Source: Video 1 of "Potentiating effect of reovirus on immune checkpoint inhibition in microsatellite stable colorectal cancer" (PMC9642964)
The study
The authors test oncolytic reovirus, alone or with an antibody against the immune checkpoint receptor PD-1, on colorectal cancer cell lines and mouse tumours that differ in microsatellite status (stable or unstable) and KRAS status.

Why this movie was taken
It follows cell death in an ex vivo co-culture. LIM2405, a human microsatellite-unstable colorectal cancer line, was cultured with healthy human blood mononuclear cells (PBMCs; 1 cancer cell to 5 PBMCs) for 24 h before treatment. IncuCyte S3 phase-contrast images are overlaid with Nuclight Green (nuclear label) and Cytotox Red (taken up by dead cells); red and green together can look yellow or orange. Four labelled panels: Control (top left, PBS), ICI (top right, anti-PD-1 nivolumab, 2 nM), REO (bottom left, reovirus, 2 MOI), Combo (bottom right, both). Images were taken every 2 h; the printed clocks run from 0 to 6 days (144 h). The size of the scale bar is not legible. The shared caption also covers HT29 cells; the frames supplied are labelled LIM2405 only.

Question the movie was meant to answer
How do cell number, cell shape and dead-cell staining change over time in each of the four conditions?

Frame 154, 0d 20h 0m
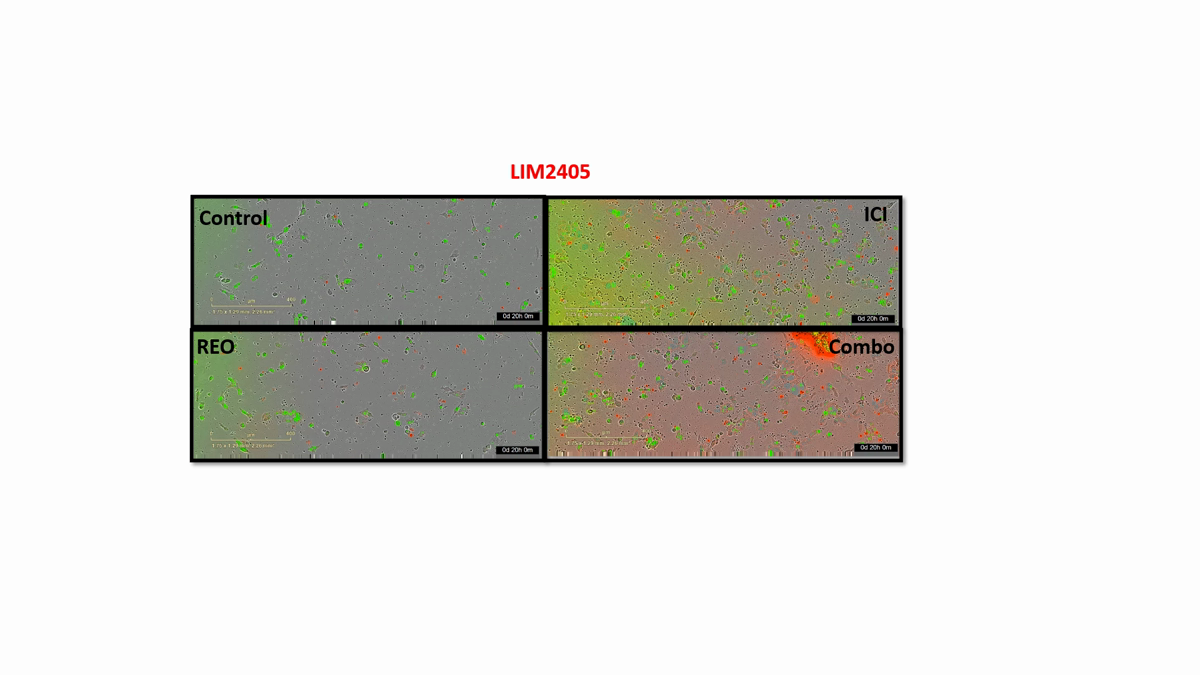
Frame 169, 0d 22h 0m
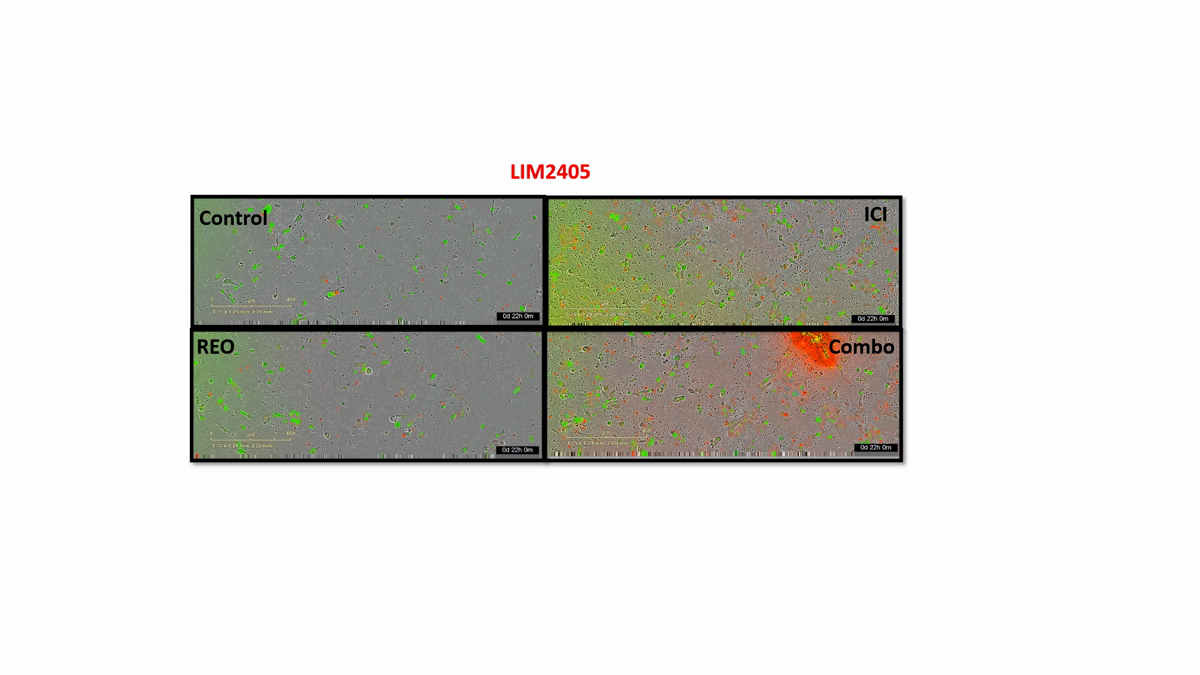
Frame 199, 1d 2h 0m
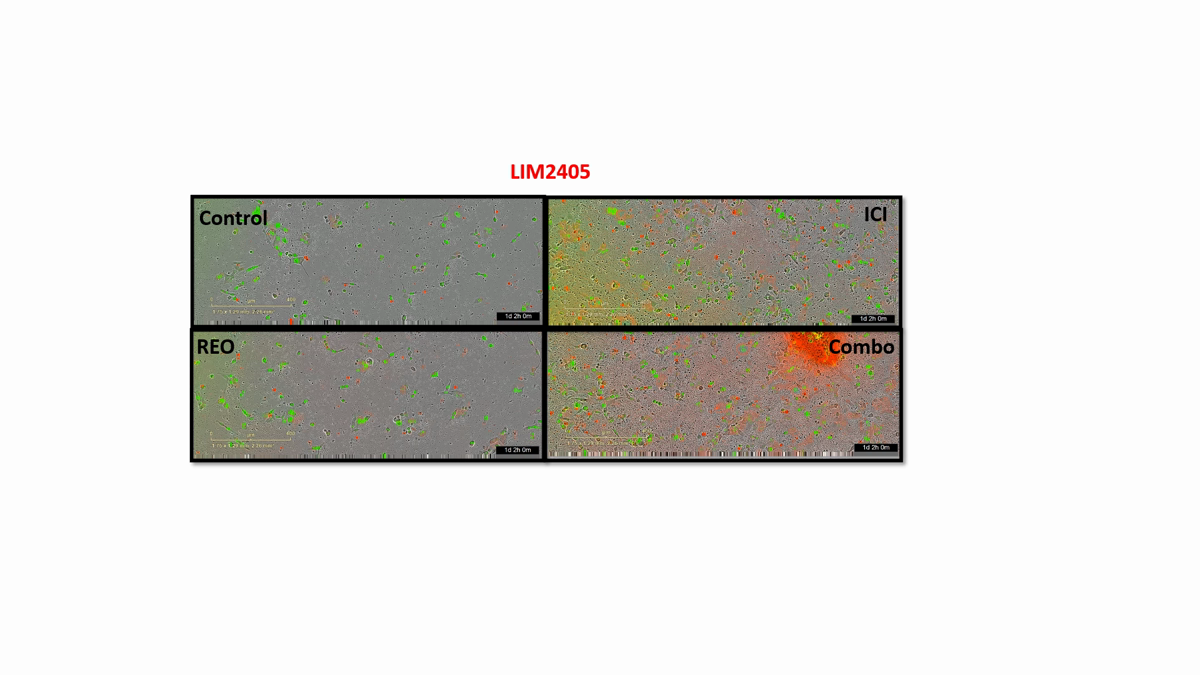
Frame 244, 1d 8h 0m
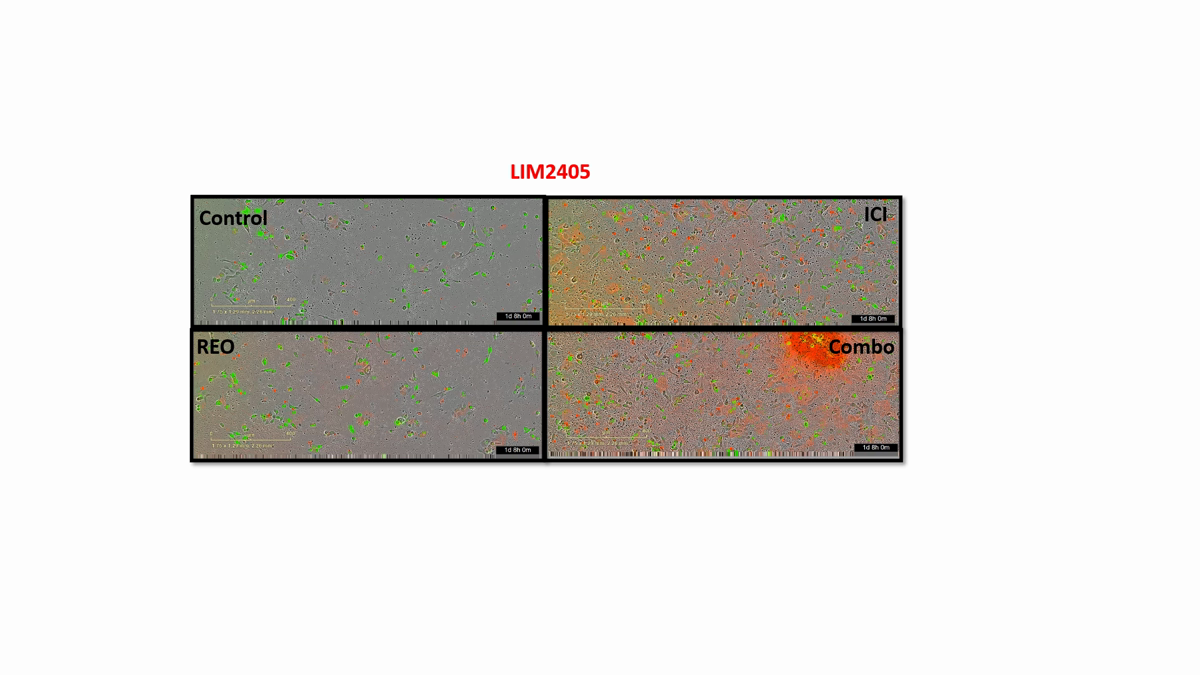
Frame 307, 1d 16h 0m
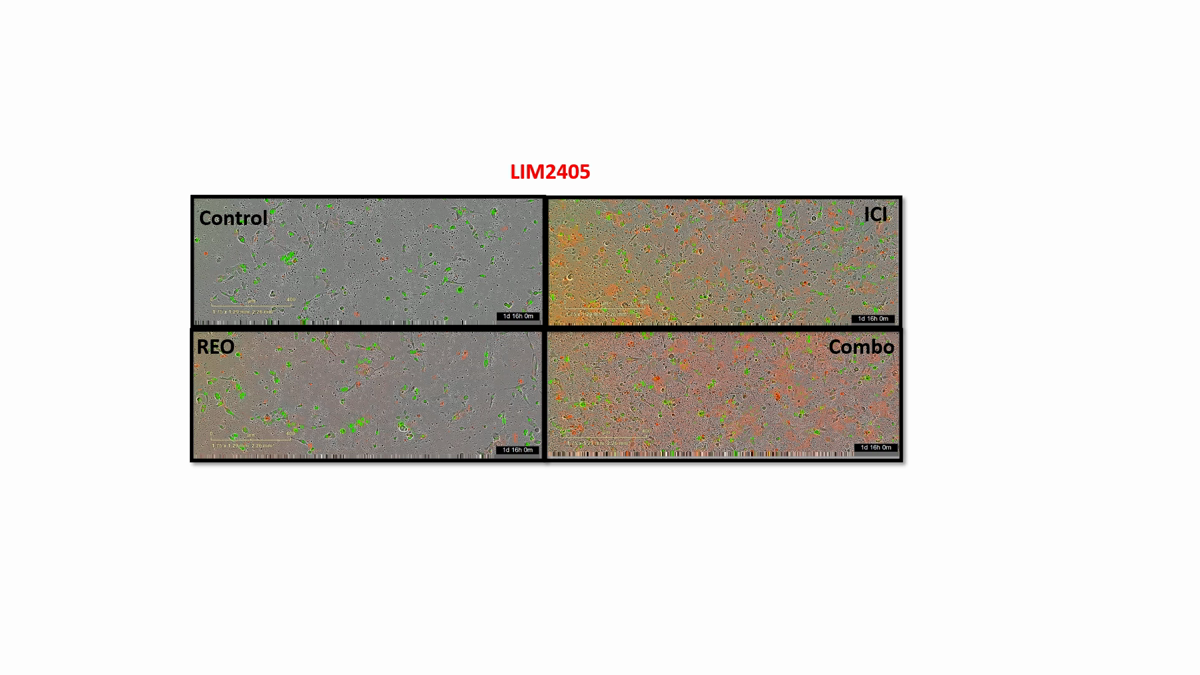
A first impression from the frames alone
The final ranking of death (ICI and Combo > REO > Control) already exists before the probable treatment time. Seen: from 20 to 46 h, ICI and Combo carry the most Cytotox label, REO carries visibly more compact spots and haze than Control, and Control is lowest. After the label falls at 48-60 h, the same order returns and is kept to 144 h. Seen: ICI and Combo are two to three times denser from 2 h, and REO has about twice Control's labelled cells by 66 h. Inference: the late death may reflect a property each well had early on (local tumour density, PBMC load or preparation damage) rather than the drug or virus. This weakens the summary's suggestion that the REO-Control gap is a cleaner viral hint. It assumes treatment came near 44-48 h, which the movie does not state.

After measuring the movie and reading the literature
Early red stain is not early lasting death
The two wells with most late tumour-cell death were already 2.4-3.4 times denser and redder before the likely treatment time, but 20 of 21 early red tumour nuclei that could be followed lost the red within 2 h at 48 h, so most of that early signal was not a lasting mark of death, and what drives the later differences cannot be decided.

What cannot be settled comes first: whether treatment or well loading caused the late differences. There is one field per arm, and density is aligned with arm.

The first reader is right about total dye. Cytotox covers 1.3% of Control, 2.8% of REO, 10.5% of ICI and 11.0% of Combo at 28-46 h, and 1.0, 2.5, 8.5 and 8.8% at the end. The wells were unequal from 2 h: 61, 77, 184 and 206 rounded cells.

The fraction of tumour nuclei that are red is another matter. ICI and Combo lead Control at 28-46 h (.32, .34 v .25), but REO does not (.21). At 50-66 h all four are at .05-.09. They then part to .46 Control, .71 REO, .93 ICI and .93 Combo. Across the four panels the rank correlation with the final order is .74 at 28-46 h, in the reader's favour, and -.83 at 50-66 h.

Following nuclei across the disturbance explains part of this. Of 21 red nuclei matched between 46 and 48 h, 20 were still green but no longer red; between 44 and 46 h only 13 of 52 changed. Cells that are truly dead should not usually recover, so much early red was probably diffuse dye or overlying signal. The caution is that only 24-33% of nuclei could be matched, and detached dead cells would be missed.

Is density the cause of late death? Local crowding is not: uncrowded nuclei in ICI and Combo are as often red (48/53, 49/52) as crowded ones, and exceed uncrowded Control (21/46) and REO (41/55). Well-wide PBMC load remains possible. For REO against Control, two density-matched tile bins reverse the gap (.58 v .68; .51 v .61; 2-4 tiles each), so it is only suggestive, as the reader warned.

HT29 does not repeat the full ranking, though Control has least red area both early and late there and early-late rank correlation reaches .60.

Treatment near 42-48 h is inferred from seeding-like cells at 2 h, small cells and dye at 20 h, and handling at 40-48 h. The Methods instead call the images 0-144 h post treatment. Fig. 3B and Supp. Fig. 4 show only pooled folds.

Density confounding is known. This is a quality-control note on one movie.

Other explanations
A. Treatment causes the late differences (about 40%). For: divergence starts from a common level; with local crowding matched (0-2 neighbours within 25 px) late red nuclei are Control 21/46, REO 41/55, ICI 48/53, Combo 49/52, and crowding makes no difference within ICI (48/53, 83/89, 63/68, 12/13) or Combo (49/52, 82/89, 64/71, 10/10) (three frames, so nuclei are counted repeatedly). Against: tiles with 30-50 objects per 10,000 px at 2 h give Control .68 (n=2) v REO .58 (n=4), and tiles with 2-4% green at 48-58 h give .61 (n=3) v .51 (n=2): the REO-Control gap reverses there. Local matching cannot remove well-wide load.
B. A well property fixes the whole ranking throughout, as first proposed (about 15%). For: total-label order; density; .74 rank correlation. Against: -.83 at 50-66 h; REO = Control at 28-46 h; 20/21 followed nuclei lose label.
C. Display or threshold artefact alone (about 5%). Against: three thresholds, two methods, visible by eye. The low level at 56-66 h is threshold-dependent: .22-.32 at T=20, .01-.03 at T=45, with Control highest or equal each time.
D. A different field after 46-48 h (about 10% in any panel). Whole-image correlation was poor, but nuclei match at shifts of 6-10 px in all four panels, above every random shift.

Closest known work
Nearest opened: PMC5674849 (passages): plating density and division rate confound drug-response measures. Same concern; no PBMC, virus or dead-cell dye.
PMC6707257 (passages): CTL density and E:T ratio alter killing, with less killing per CTL at high density; antigen-specific CTL, melanoma, overnight.
PMC9642964, the source (opened in part): same data, does not discuss this.
Not opened, search text only: PMC12388702 (seeding density in cytotoxicity assays); PMC4288473 (killing depends on tumour-cell density).
Left as new: only the description of this movie's imbalance and its non-lasting early red label.

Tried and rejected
Early label as predictor inside panels: no consistent relation (n=5-11 tiles). Pooled rho .60 for early red and .49 for early fraction is mostly between-panel. Control tiles lean towards density (rho .80, n=5, p=.10), ICI and Combo the other way (-.47, -.55). Whole-image and green registration at 46-48 h was unreliable and replaced by point matching. Nucleus counting checks: 18 h, before dye, 0-3%; 144 h ICI/Combo 93-96%. My earlier statement that HT29 fractions stay .44-.48 'throughout' was wrong and is withdrawn; that range is 28-46 h only. First script printed nothing and was redone.

